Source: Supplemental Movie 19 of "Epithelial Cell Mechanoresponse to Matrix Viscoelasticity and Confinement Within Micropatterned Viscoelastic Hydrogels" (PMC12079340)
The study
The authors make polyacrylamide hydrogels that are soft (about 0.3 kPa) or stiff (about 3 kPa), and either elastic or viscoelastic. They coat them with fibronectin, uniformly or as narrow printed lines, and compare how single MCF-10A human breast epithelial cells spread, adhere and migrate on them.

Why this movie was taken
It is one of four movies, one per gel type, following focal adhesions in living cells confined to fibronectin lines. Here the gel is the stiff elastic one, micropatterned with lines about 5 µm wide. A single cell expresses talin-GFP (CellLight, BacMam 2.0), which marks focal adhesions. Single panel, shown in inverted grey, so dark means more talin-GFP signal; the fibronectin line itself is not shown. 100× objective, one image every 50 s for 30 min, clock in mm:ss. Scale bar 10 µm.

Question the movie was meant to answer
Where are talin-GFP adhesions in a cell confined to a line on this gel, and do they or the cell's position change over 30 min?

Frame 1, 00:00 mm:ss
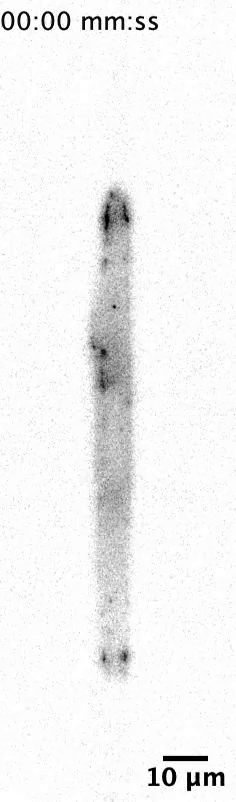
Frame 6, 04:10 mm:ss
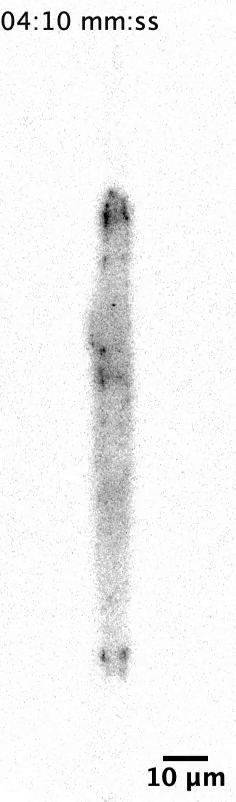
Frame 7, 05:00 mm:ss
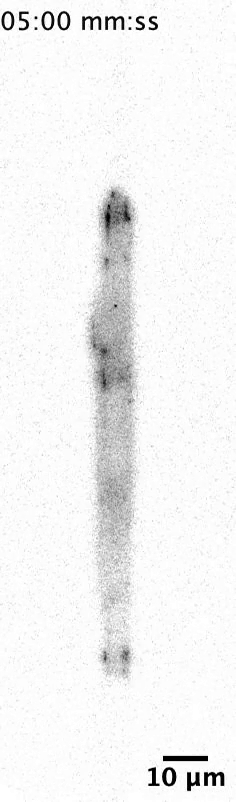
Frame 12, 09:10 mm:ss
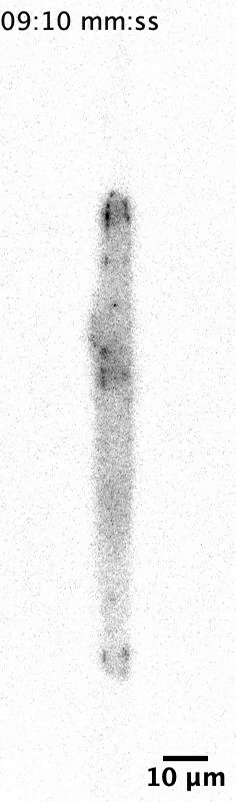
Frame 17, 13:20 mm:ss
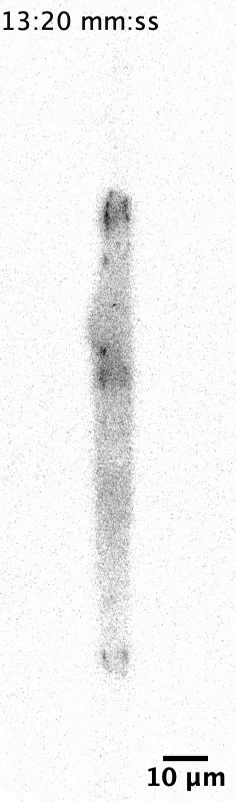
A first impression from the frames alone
Adhesion is lopsided across the line: the bulge-side margin holds most of the lasting sites and the last weak-end anchor. Seen: the stronger strong-tip streak, the stronger site behind it, the mid-body spot and the flank streak all lie along the margin that carries the mid-body bulge. At the weak end the sites begin similar, but the bulge-side one survives longest while the opposite one slips and fades. At the strong tip it is also the opposite margin whose adhesion loses its inner part. The earlier notes treat asymmetry only along the line. Inference: the cell may sit off-centre, one printed edge may carry more fibronectin, or a shared stress fibre may run along that margin and stabilise its adhesions. Tilted focus is a competing explanation.

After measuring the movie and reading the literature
Adhesions stronger along one side of the line
In one cell stretched along a narrow sticky line, its grips form two straight rows about 5 µm apart and one row is mostly stronger and keeps the last grip at the retracting end, but in the one comparable second cell the last grip was on the side opposite to where the cell overhangs, so the link to the bulge did not repeat.

What goes against the finding comes first. Fibronectin, actin and z-stacks, which the proposed causes need, are not in these files. The one further cell that can be tested does not support the link to the bulge: in movie 20 the outline lies left of the line axis early on, yet its rear anchor is stronger and longer-lived on the right. The last rear anchor is thus on the overhanging side in 1 of 2 cells. Soft-gel movies 17 and 18 lack comparable adhesion pairs.

In the main cell the lopsidedness itself is largely real. Talin-GFP is stronger on the left at the site behind the strong tip and at mid-body in 6 of 6 time bins, and at the strong tip until the two sides converge. These signals are far above split-frame noise. At the weak end two adhesions face each other. The right is slightly stronger at first, then fades, slides inward and is gone by frame 35; the left dips, recovers relative to cytoplasm and persists to frame 37, although it also slides 3.3 µm.

The description needs narrowing. The main sites do not follow the bulging outline but form two straight rows 4.9 µm apart, with the mid-body spot 2.9 µm inside the cell edge. The spacing fits the printed line; that these rows are its edges is inferred. One stretch below mid-body is right-stronger in 6 of 6 bins, while the longer lower body leans slightly left. At the tip both inner parts weaken and an outer right piece persists.

Bleaching is common to both sides and there is no lateral drift. Tilt is unlikely but not excluded: the right outline is as sharp as the left at mid-body, and blurrier lower down. The outline sits slightly left of the adhesion axis in 22 of 23 bins, so an off-centre cell remains possible.

The best reading is ordinary: edge-located adhesion pairs with unequal strengths and release times, within the rear disassembly the authors describe. Four of four nominal pairs on one side gives only p=0.125, and they are not independent. The paper scores front and rear patches but plots no left-right comparison; border localisation is known. What remains is small: one rear partner outlasts the other in 2 of 2 stiff-gel cells, which unequal timing alone would give.

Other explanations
(a) A shared stress fibre or tension along the left edge (about 15%). For: collinear left sites, streaked flank. Against: front and rear disagree in movie 20. No actin channel: untested.
(b) More fibronectin on the left edge, or an off-centre cell (about 15%). For: in movie 19 the outline midline lies left of the site axis in 22 of 23 row bins (0.4-6.1 px; the last is 0.0), mostly about 2 px or 0.5 µm outside the bulge. Against: movie 20 also overhangs left early but keeps its rear anchor on the right; rows 395-430 are right-stronger. The site axis is drawn from the adhesions themselves, and the background track is too irregular for edge density. Fibronectin is not shown: untested.
(c) Tilted focus (about 5%). Against: at rows 270-480 the right outline is as sharp as or sharper than the left (4.8-5.8 vs 5.9-6.2 px), and the weak-end order reverses without drift. For: the right outline is blurrier at rows 480-640 (up to 8.8 vs 6.1 px) and right sites are broader, though two streaks share the tip window. Not excluded without a z-stack.
(d) Bleaching or display scaling: both sides share it, so it does not by itself give opposite left/right trends in one frame (inference).

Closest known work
Nearest opened: PMC12079340 (source). Same cell and the same rear disassembly, described end to end; what is left is only the margin-to-margin difference in this cell.
PMC7017285 (opened, passages): FAK and phosphotyrosine proteins along the inner border of adhesive micropatterns in fibroblasts; same edge location, no left-right lifetimes in the passages read.
PMC9755580 (opened, passages): fibroblasts on 10 µm stripes, front/rear adhesion and stick-slip rear release; no left-right comparison in the passages read.
PMC11062138 (opened, passages): review of 1D migration, front versus rear.
PMC6941913 (Hennig 2020): tried, not in the open collection; untested, and the most likely place for prior images.
PMC7357833: abstract only.

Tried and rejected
My first filing judged movie 20's bulge by eye as right-sided and claimed 2 of 2; measuring the outline against the line axis contradicted it, so it is withdrawn. In movie 20 later frames are nearly centred on the site axis, and the three axis estimates differ by up to about 6 px. Half-cell L/R totals (about 0.9-1.3 over the cell proper): too coarse. Fixed boxes relative to the cell centre give negative right-tip values because the centre strip is bright; band-passed maxima preferred. Tracker positions for the weak right site in frames 36-37 are noise picks. Near-midline dot (305,114) ignored. Searches for left-right adhesion asymmetry on lines gave no match in the titles and abstracts seen.

